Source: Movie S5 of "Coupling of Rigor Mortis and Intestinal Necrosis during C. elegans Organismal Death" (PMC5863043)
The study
The authors examine how the nematode C. elegans dies, either of old age or after lethal chemical or heat stress, by following body length, muscle state, calcium, ATP and blue intestinal autofluorescence in whole worms.

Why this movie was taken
It follows ATP in muscle during killing. A young adult hermaphrodite expresses the ATP sensor Queen-2m in body wall muscle (myo-3 promoter; probably strain GA2001, not stated for the movie) and is exposed to a lethal dose of the organic peroxide tBOOH (14% in the paper's standard assay). Queen-2m is ratiometric: emission at 545 nm is recorded with excitation at 402 and at 482 nm, and a higher 402/482 ratio means more ATP. Brightness alone is therefore not ATP. The movie appears to be a single colour view; how its colours map to the two excitations is not stated, nor which end is the head. Real time covered is 17 min, in 35 frames (about 30 s apart, matching the paper's standard interval). No clock or scale bar is visible in the frames checked.

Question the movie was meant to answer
Does the ATP signal in body wall muscle change during tBOOH exposure, and if so when and where along the body?

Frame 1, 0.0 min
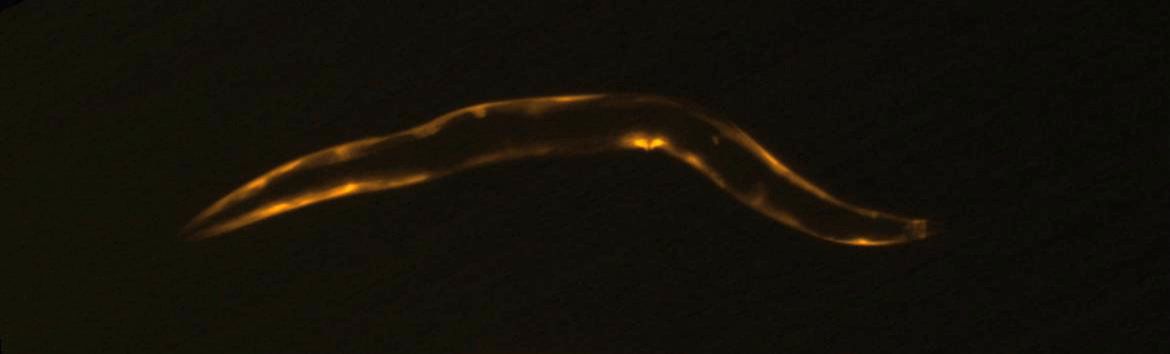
The body wall muscle of this worm forms four longitudinal bands of mononucleate cells under the hypodermis and cuticle; seen edge-on, they appear as two labelled strips flanking a dark interior, because myo-3 drives Queen-2m in muscle but not in the intestine or pharynx. A compact bright pair of patches on one flank, a little beyond mid-body, is probably the vulval muscles, which also express myo-3 and would mark the ventral side. A faint thin process continues past a small box of muscle at the blunter end, resembling the hermaphrodite tail spike, so the tapered end is probably the head.

Normally, dorsal and ventral bands contract alternately against internal fluid pressure. Myosin cross-bridge release and calcium pumping into the sarcoplasmic reticulum both consume ATP, supplied by mitochondria and glycolysis. tBOOH oxidises thiols and lipids and can disable both supplies. If ATP falls, muscle could lock in rigor, and failing pumps would let calcium rise and drive contraction, so the movie asks when and where energy fails.

At this first time point the worm is extended in a shallow S, with smooth contours and continuous muscle bands, so there is no sign of gross hypercontraction. The brighter patches probably reflect cell bodies, overlap or uneven expression; with no ratio available, they cannot be read as ATP-rich. One frame cannot show whether the worm is moving, or how long it has been exposed.

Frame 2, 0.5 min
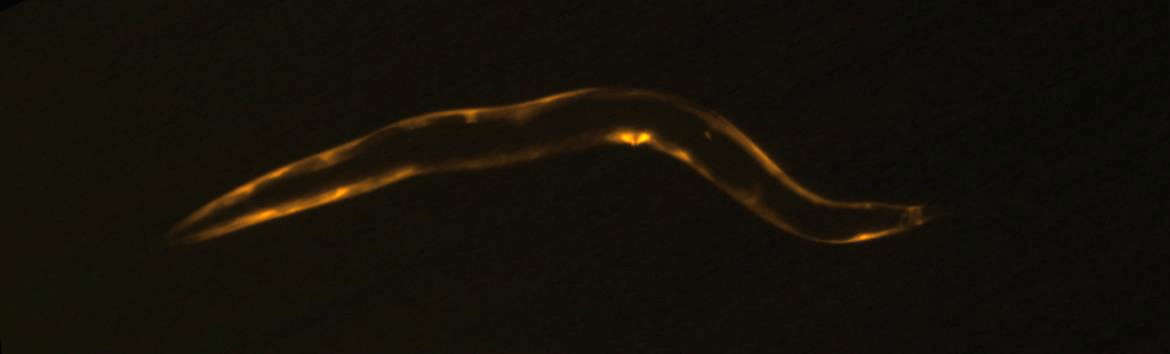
The muscle is probably still able to shorten and relax, because the worm changed posture without losing length. The bend beyond the presumed vulva, toward the blunter end, deepened: that end curled away from the vulval flank, as expected if muscle opposite it shortened while the vulval-side band was stretched. Most of the body also shifted slightly toward the more tapered end. Drift or flow could explain the shift, but less easily the local bending. At one frame per 30 s, complete swimming or crawling cycles would be missed, so I cannot call this coordinated locomotion.

Any energy loss has not visibly stopped movement or produced whole-body contraction. The same bright patches travel with the same stretches of muscle, which supports reading them as fixed features such as cell bodies or uneven sensor expression, rather than a moving ATP signal. Small differences in intensity are within what refocusing or repositioning could produce, and no ATP change can be inferred.

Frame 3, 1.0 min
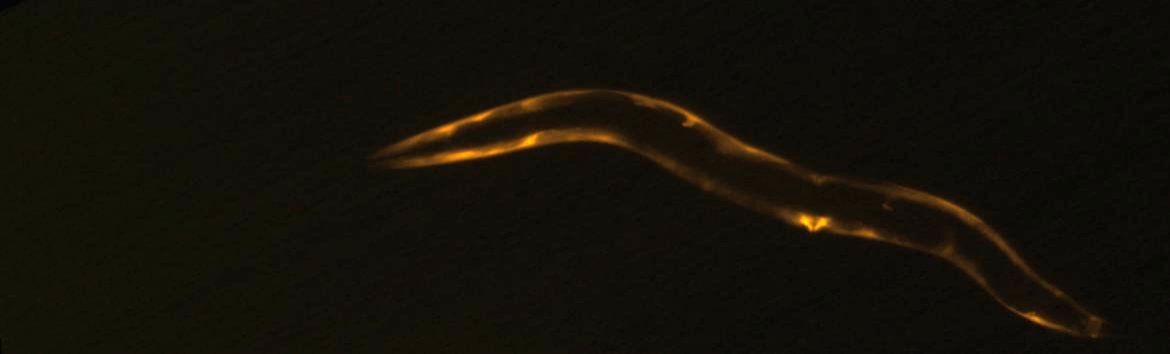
The worm's muscles are still actively driving movement: its body advanced by roughly a quarter of its length toward the blunter end, opposite to the previous shift, and its bends changed sides. If the blunter end is the tail, this is backward movement, which could be an avoidance reversal from the peroxide or a spontaneous one. The stretch at the presumed vulva was curved toward that flank and is now nearly straight or slightly reversed, while the region just beyond it toward the blunter end now bends the other way. The main crest stayed roughly in place as the body slid past, putting it much nearer the tapered end. This is expected when alternating dorsal and ventral contraction passes along the body toward the head, and strengthens the case for locomotion over drift, though 30 s gaps hide the wave.

Sustained bending implies that cross-bridge cycling and calcium removal are still supplied with ATP. Labelled length is about unchanged, so no hypercontraction is evident, and the brightness pattern still travels with the tissue, giving no evidence of an ATP change.

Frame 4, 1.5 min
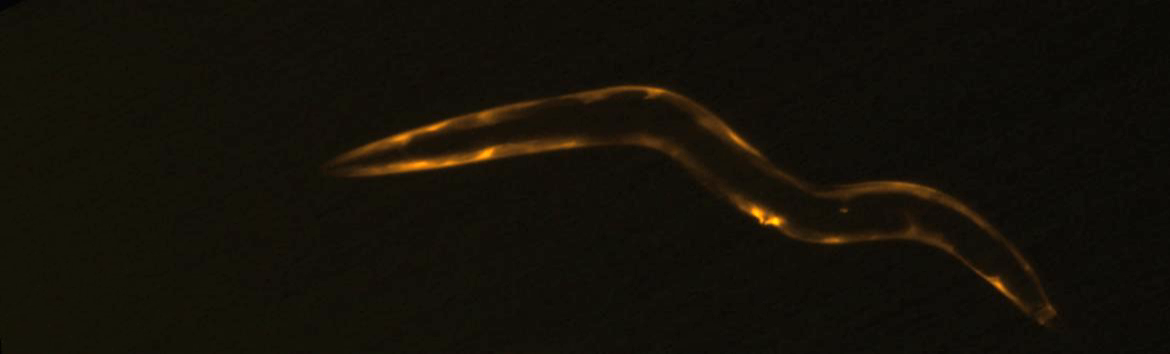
The worm's muscle is still contracting in opposed groups, and its direction of travel has reversed: the body slid back toward the tapered end, probably head-first, by less than a tenth of its length. The bends sharpened while staying roughly in place, so each now lies nearer the blunter end relative to the tissue. At the main crest the vulval-side band lies on the inner curve and is probably shortened; just beyond the vulva, toward the blunter end, the opposite band does so. A bending wave passing toward the tail would push the body forward in this way, whereas drift alone would not deepen bends of opposite sign. I cannot tell whether the switch from backward to forward movement is a response to the peroxide or ordinary behaviour.

The paired patches form a V that tilts with the body wall, strengthening their identification as vulval muscles. Body length is about unchanged, arguing against hypercontraction. Muscle still has usable ATP, but the sensor pattern moves with the tissue and shows no clear ratio change.

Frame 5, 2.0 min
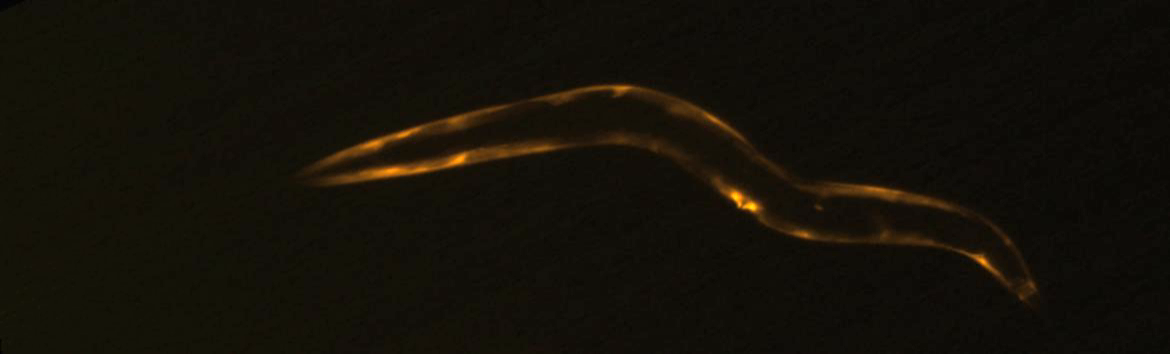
The worm's muscle is still relaxing as well as contracting: the body slid a few percent of its length further toward the tapered end, and the bend just beyond the vulva eased. There, the band opposite the vulva was drawn into a dip and now runs flatter, as expected if it partly relaxed and lengthened. The main crest persists and slipped only slightly relative to the tissue, so the body largely followed its own curved track, which fits slow crawling-like movement but could include some passive sliding.

Net travel was smaller than in the previous two intervals. That could be early weakening under peroxide or simply a pause or back-and-forth movement hidden between frames. Relaxation is informative because detaching myosin and clearing calcium both need ATP, so there is no sign of rigor. The worm keeps its length, and the vulval muscles and other bright stretches keep their pattern, giving no evidence that the ATP ratio has changed.

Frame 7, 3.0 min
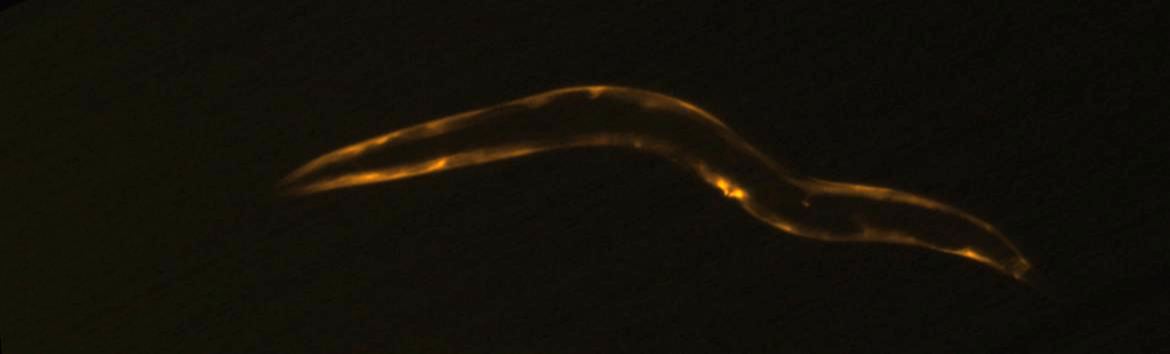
The worm's muscle can still change the curvature of the blunter end, but most of the body now holds its shape. The tip, hooked toward the vulval flank, first straightened, as expected if the vulval-side band relaxed or the opposite band shortened. The dip just beyond the vulva sharpened slightly, then eased. Later, the whole worm tilted and moved a few percent of its length toward the tapered end, so part of the tip's final displacement is probably passive carriage rather than bending.

The tapered half kept nearly the same curve, and the main crest moved with its tissue instead of the body sliding through it. No bending wave is apparent there. Progress is far slower than the early quarter-length move, which strengthens the case for weakening, though a pause or failing motor nerves would look alike.

Length is maintained, so there is no hypercontraction. The sensor pattern still travels with the tissue, and nothing here shows a change in the ATP ratio.

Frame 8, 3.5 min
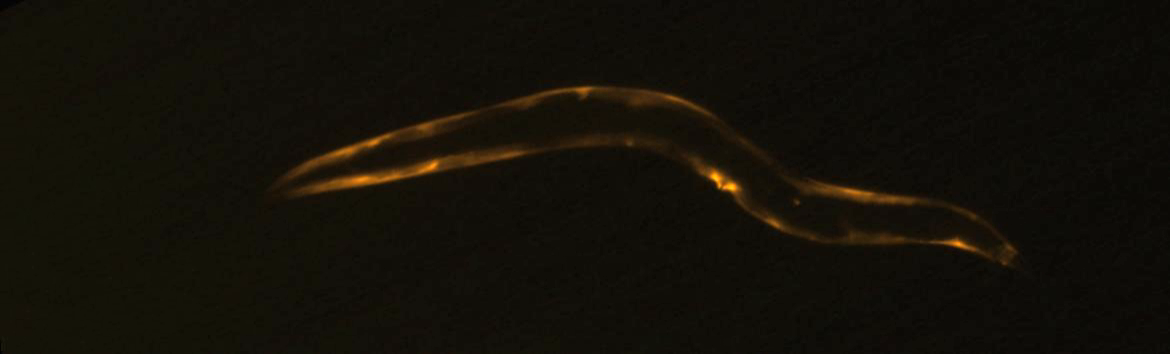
The blunter end is still changing shape through muscle activity, while the rest of the worm nearly holds its posture. The bend toward the vulval flank, previously spread along this end, is now concentrated closer to its tip, and the stretch behind it is straighter. This fits vulval-side muscle shortening near the tip while its partner behind relaxes, or the opposite band there shortens. The whole body also moved one or two percent of its length toward the tapered end with a slight tilt. A weak bending wave could have pushed it, but passive carriage could account for much of this.

Local bending shows that some muscle still responds and so has usable ATP, while the sluggish body leaves the possibility of weakening open. The worm keeps its length and the bright patches stay with their tissue, so neither hypercontraction nor a change in the Queen-2m ratio is evident.

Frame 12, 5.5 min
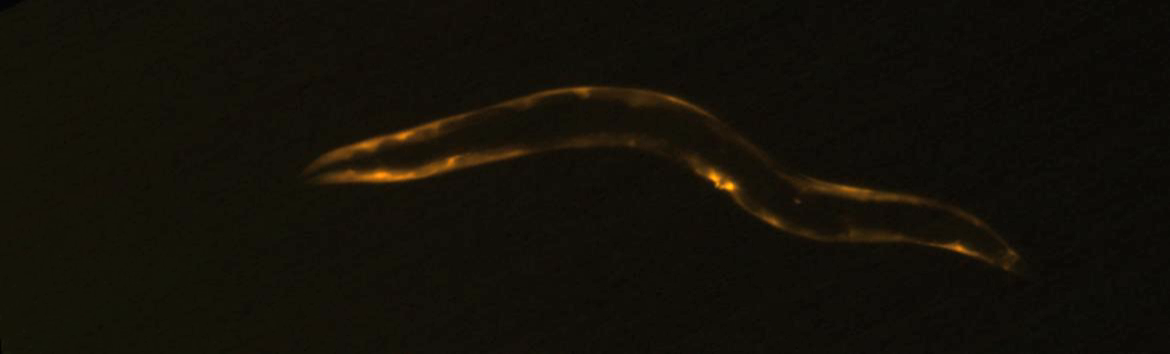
The muscle at the tapered end now shortens on both flanks at once, probably the start of local hypercontraction. From 3.5 to 4.5 min that end barely changed. It then retracted mainly by 5.0 min, and further by 5.5 min, losing roughly a tenth of its length between tip and main crest. The bright patches moved inward with it, and both bands became thicker and scalloped. Opposed bands shortening together replaces the alternating pattern of locomotion. Tilting out of focus could hide a tip, but is less likely to bunch the bands this way.

The crest, vulval muscles and blunter half stayed nearly still, so the body did not slide and probably has little remaining locomotor drive. Calcium may have risen as pumps or membranes failed; the initial shortening still needs some ATP, while true rigor would hold it once ATP runs out. Local brightening fits sensor packed into shorter, thicker muscle, and I see no clear ratio change.

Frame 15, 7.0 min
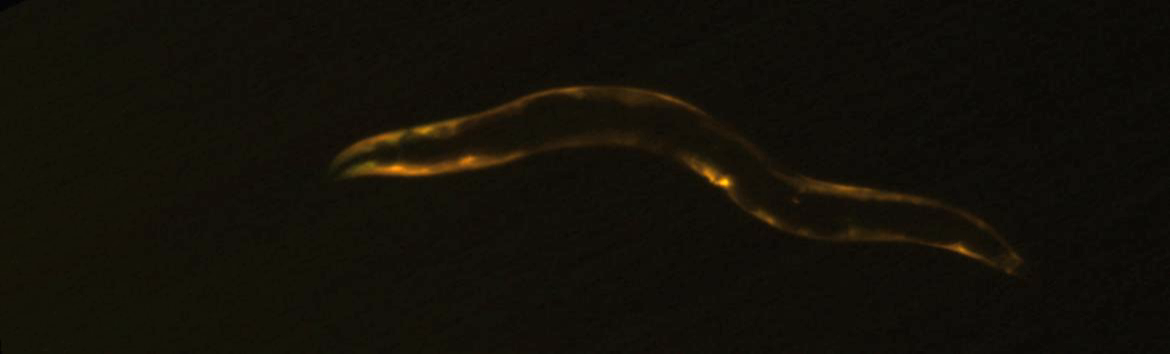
The muscle at the tapered end is now probably losing ATP, with the ratio change following the start of contraction. The balance between the two Queen-2m signals shifts at the extreme tip by 6.0 min, strengthens by 6.5 min, and by 7.0 min reaches patches further back, especially on the flank opposite the vulva. Mid-body and blunter-end muscle show no clear shift. The shift recurs in successive frames in the same tissue, unlike the earlier brightness fluctuations. Because the signal mapping is unstated, I infer that ATP falls from the context; intestinal fluorescence, or oxidation or acidification affecting the sensor, could contribute.

The tip retracts another three to four percent of body length, slowing after its earlier pull, while the blunter half barely moves. Calcium-driven contraction and pumping may be spending ATP that damaged mitochondria and glycolysis cannot replace. As ATP runs out, myosin would stay attached to actin, so this shortening could set into rigor.

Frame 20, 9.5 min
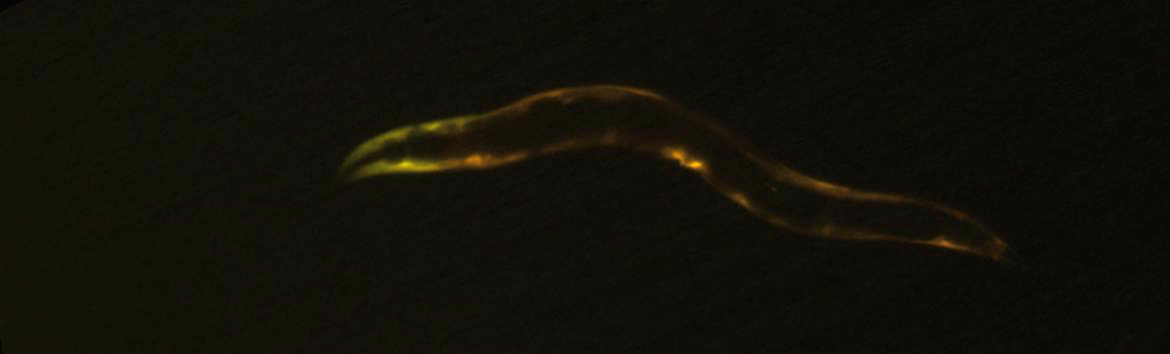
Muscle energy failure is now probably spreading backward from the tapered end, with contraction running ahead of it. The Queen-2m shift becomes clear on both flanks by 8.0 min, then strengthens and extends more slowly, covering roughly the first fifth of the body by 9.5 min; muscle farther back shows no clear shift. In the band opposite the vulva, one sensor signal rises by about a sixth while the other falls by about a fifth. Such opposite changes fit a real excitation shift and not simply bleaching or thicker muscle. They lie around a mostly dark interior, which weakens intestinal fluorescence as the explanation. Falling ATP remains an inference, because oxidation or pH could also affect the sensor.

Shortening has meanwhile moved into tissue without a ratio change. The stretch from the tapered tip to the vulval muscles loses about six percent of body length, drawing the vulva toward the head. The region beyond the vulva grows about five percent longer, so it is being stretched, probably by the pull and by fluid displaced from the contracting front half, and has not yet joined the contraction. The affected tip hardly retracts further, as expected if it is setting into rigor. This order fits calcium-driven contraction using ATP before supply fails; spread from cell to cell or graded peroxide damage could both produce it.

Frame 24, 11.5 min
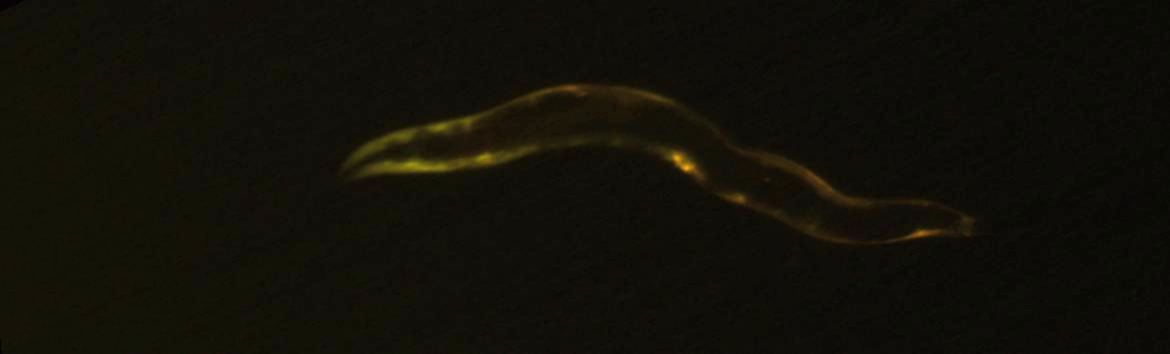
The muscle beyond the vulva now joins the contraction, while probable energy failure advances toward mid-body behind it. The blunter end retracts slowly at first, then faster after 10.5 min and most by 11.5 min, bringing its tip roughly a tenth closer to the vulva and reversing its earlier stretch. Some of this is bending: the dip beyond the vulva deepens and the end curls away from the vulval flank, as expected if the opposite band pulls harder. But a bright patch on the vulval-side band also draws closer to the tip, so that flank probably shortens too. This active contraction suggests usable ATP remains there.

The Queen-2m shift spreads from about 10.5 min, farther along the vulval-side band, nearing the vulva by 11.5 min; the opposite crest lags. The blunter end shows no clear shift, so contraction again precedes the inferred ATP fall.

The interior between the bands also begins to glow, just behind the head by 10.5 to 11.0 min and back to just short of the vulva by 11.5 min. This is probably death fluorescence in the intestine, which peaks with ultraviolet excitation and spreads from front to rear as gut cells die (PMC3720247). It is weighted toward the signal that falls in muscle, so it cannot cause the muscle shift, and supports that signal being the short-wavelength, ATP-bound one.

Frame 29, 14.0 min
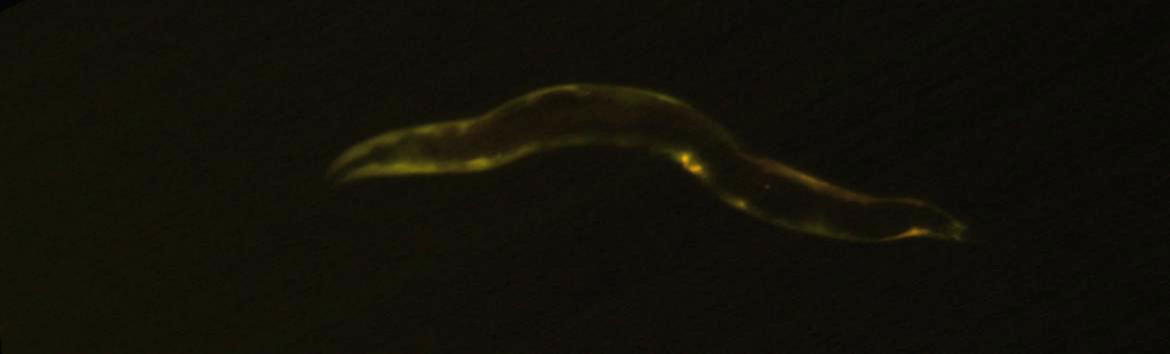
The probable energy failure now crosses mid-body, spreading unequally along the two flanks. The Queen-2m shift appears on the crest opposite the vulva by 12.0 to 12.5 min, so the flank that lagged catches up. The presumed vulval muscles shift partly at 12.0 to 13.0 min. The small box of muscle at the tail tip changes by 13.0 min, before its neighbours. The vulval-side band beyond the vulva follows from 13.5 min and is clear by 14.0 min, while most of the band opposite, and the patch near the tail tip, change little. A single front sweeping from the head would not reach the tail tip first, so muscles probably fail partly independently, or peroxide damages both ends early.

The blunter end retracts a little more until about 12.5 min, then stops and partly re-extends as the dip beyond the vulva flattens. The tapered tip also creeps outward by about two percent of body length, so the tapered half is not fully locked in rigor. Cuticle recoil or failing contractile structure could lengthen it without ATP-driven relaxation.

The head muscle bands also dim while the space between them brightens around the pharynx, with the same balance as the shifted muscle; sensor is perhaps leaking from damaged cells, though spread out-of-focus muscle could look alike. The intestinal glow still ends just short of the vulva.

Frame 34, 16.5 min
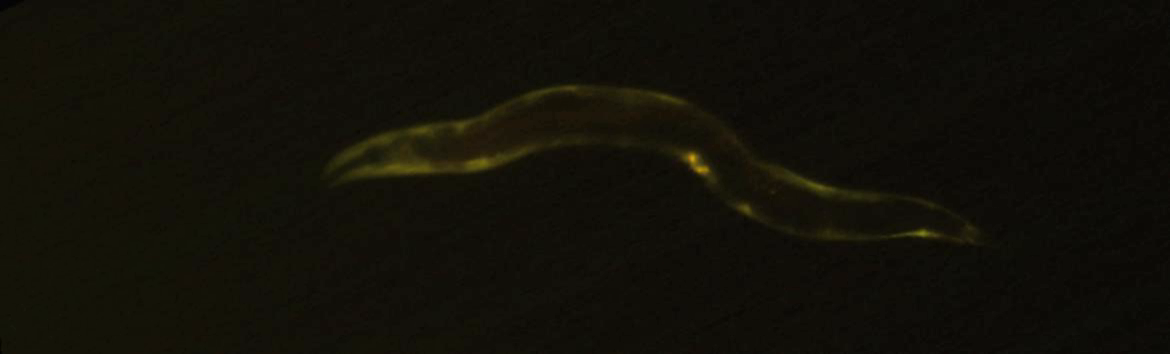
Probable energy failure now reaches the last unchanged stretches of body wall muscle, so nearly all of the visible bands carry the Queen-2m shift. The patch near the blunter tip, and the short stretch of band between it and the tip, complete their change by about 15.0 min, while the band opposite the vulva changes first in its middle and retains its earlier signal at both ends until 15.5 to 16.0 min. This patchy order does not fit a single front simply sweeping along the worm; muscle cells probably exhaust ATP at somewhat different times. The presumed vulval muscles, which shifted partly at 12 to 13 min, have stayed at a balance between the earlier and fully shifted states. They may retain some ATP, or mix overlapping cells at different stages.

The worm re-extends by about four percent of its length as both tips creep outward and the vulva is carried along, with no return of bending waves. Lengthening while the inferred ATP falls suggests that cuticle recoil outweighs weakening tension, rather than active relaxation, and argues against complete, rigid rigor at this stage.

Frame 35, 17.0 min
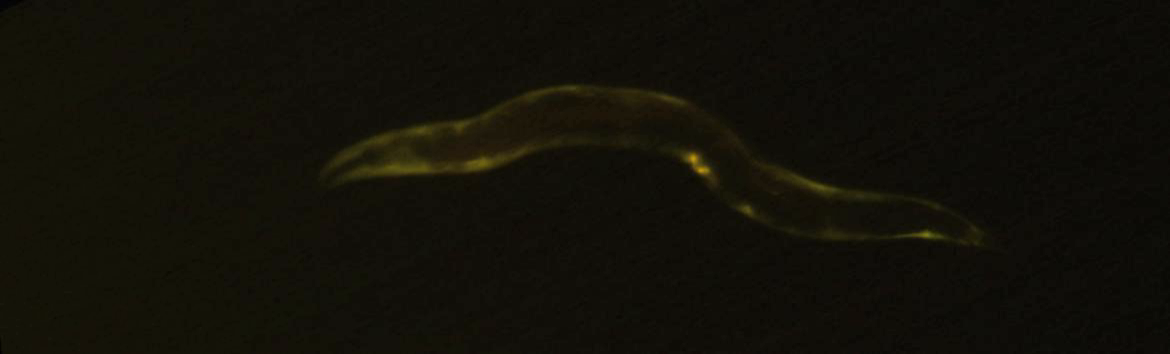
The dying worm's muscle remains without bending waves or renewed tension: both tips creep outward again, together adding about one percent of body length, as expected from continued cuticle recoil rather than rigid locking. The Queen-2m balance is otherwise steady. The body wall bands have reached their shifted state and continue to dim slightly, while the presumed vulval muscles keep an intermediate balance. The interior glow still fills the front half of the body behind the pharynx.

The thin process beyond the muscle at the blunter end is again visible, resembling the hermaphrodite tail spike, so contraction and inferred ATP loss probably began at the head and progressed unevenly tailward. Across the movie, muscle shortened before its ratio shifted, and the worm lengthened again once the shift had spread, which fits calcium-driven contraction, ATP exhaustion and then tension loss. Without a calibrated ratio or a calcium signal in this worm, that sequence remains an inference.

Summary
Body wall muscle bends the worm by contracting dorsal and ventral bands alternately; cross-bridge release and calcium pumping both need ATP. Until about 2 min the bands still drove movement, backward and then forward. From 2.5 to 4.5 min activity dwindled to weak bending, mostly near the tail. At 5.0 to 5.5 min both bands at the tapered end, probably the head, shortened together, replacing alternation with hypercontraction. The Queen-2m balance began shifting there at 6.0 min, after contraction had started. Shortening neared mid-body by about 9.5 min while the rear was stretched; the rear then contracted from about 10.5 min, leaving the worm roughly a sixth shorter at 12 to 13 min. The front, tip to vulva, lost about a quarter of its length and the rear under a tenth. The shift followed unevenly, crossing mid-body at 11.5 to 14 min and reaching nearly all muscle by 16.5 min. The front intestine began to glow at 10.5 to 11.5 min, probably death fluorescence. From about 13 min the worm partly re-extended without bending waves, probably by cuticle recoil as tension failed. Calcium overload, then ATP exhaustion, then tension loss would fit. Calcium was not imaged here; in the study's calcium movie, GCaMP3 brightens in head muscle as the head shortens, before the gut glows.

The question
Largely answered. No clear local shift is evident through 5.5 min. It begins at the head tip at 6.0 min, covers about a fifth of the body by 9.5 min, nears the vulva at 11.5 min, appears at the tail tip by 13.0 min, and includes nearly all visible bands by 16.5 min. The 5.5, 11.5 and 17.0 min frames show this best. One sensor signal falls as the other rises in the same muscle, so bleaching alone does not explain it. The mapping is unstated, but the falling signal is also the one favoured by the new intestinal glow. Because death fluorescence peaks near 340 nm excitation (PMC3720247), the falling signal is probably the 402 nm one, so an ATP fall is likely. Gut autofluorescence would push the balance the other way; oxidation or acidification could still contribute, and no calibrated ratio is shown. Head-to-tail spread rests on the faint tail spike and head shape, and the early tail-tip shift makes it imperfect.

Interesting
Muscle shortened before its sensor shifted and partly re-extended afterwards. Calcium-driven contraction may spend the remaining ATP, and later lengthening may reflect failing contractile structure. I am confident of the order, but not the cause. Imaging a calcium sensor with calibrated Queen-2m, and blocking contraction with unc-54 myosin mutants, would test whether contraction hastens ATP loss.

Opposite flanks shifted at different times at the same body level, and muscle at the tail tip shifted before its neighbours. Muscle cells may fail partly independently rather than follow one relayed front. I am fairly sure of the pattern; focus could exaggerate small differences. Cell-by-cell ratios in gap junction mutants, with controlled peroxide delivery, could separate coupling from local damage.

The presumed vulval muscles shifted at 12 to 13 min but only partway, and held an intermediate balance to 17.0 min. They may retain some ATP, or overlapping cells may mix. I am moderately sure of the plateau and unsure of its cause. Vulval-muscle-specific Queen-2m, with the ATP-insensitive QUEEN-NA (PMC4185378) as control, would test this.

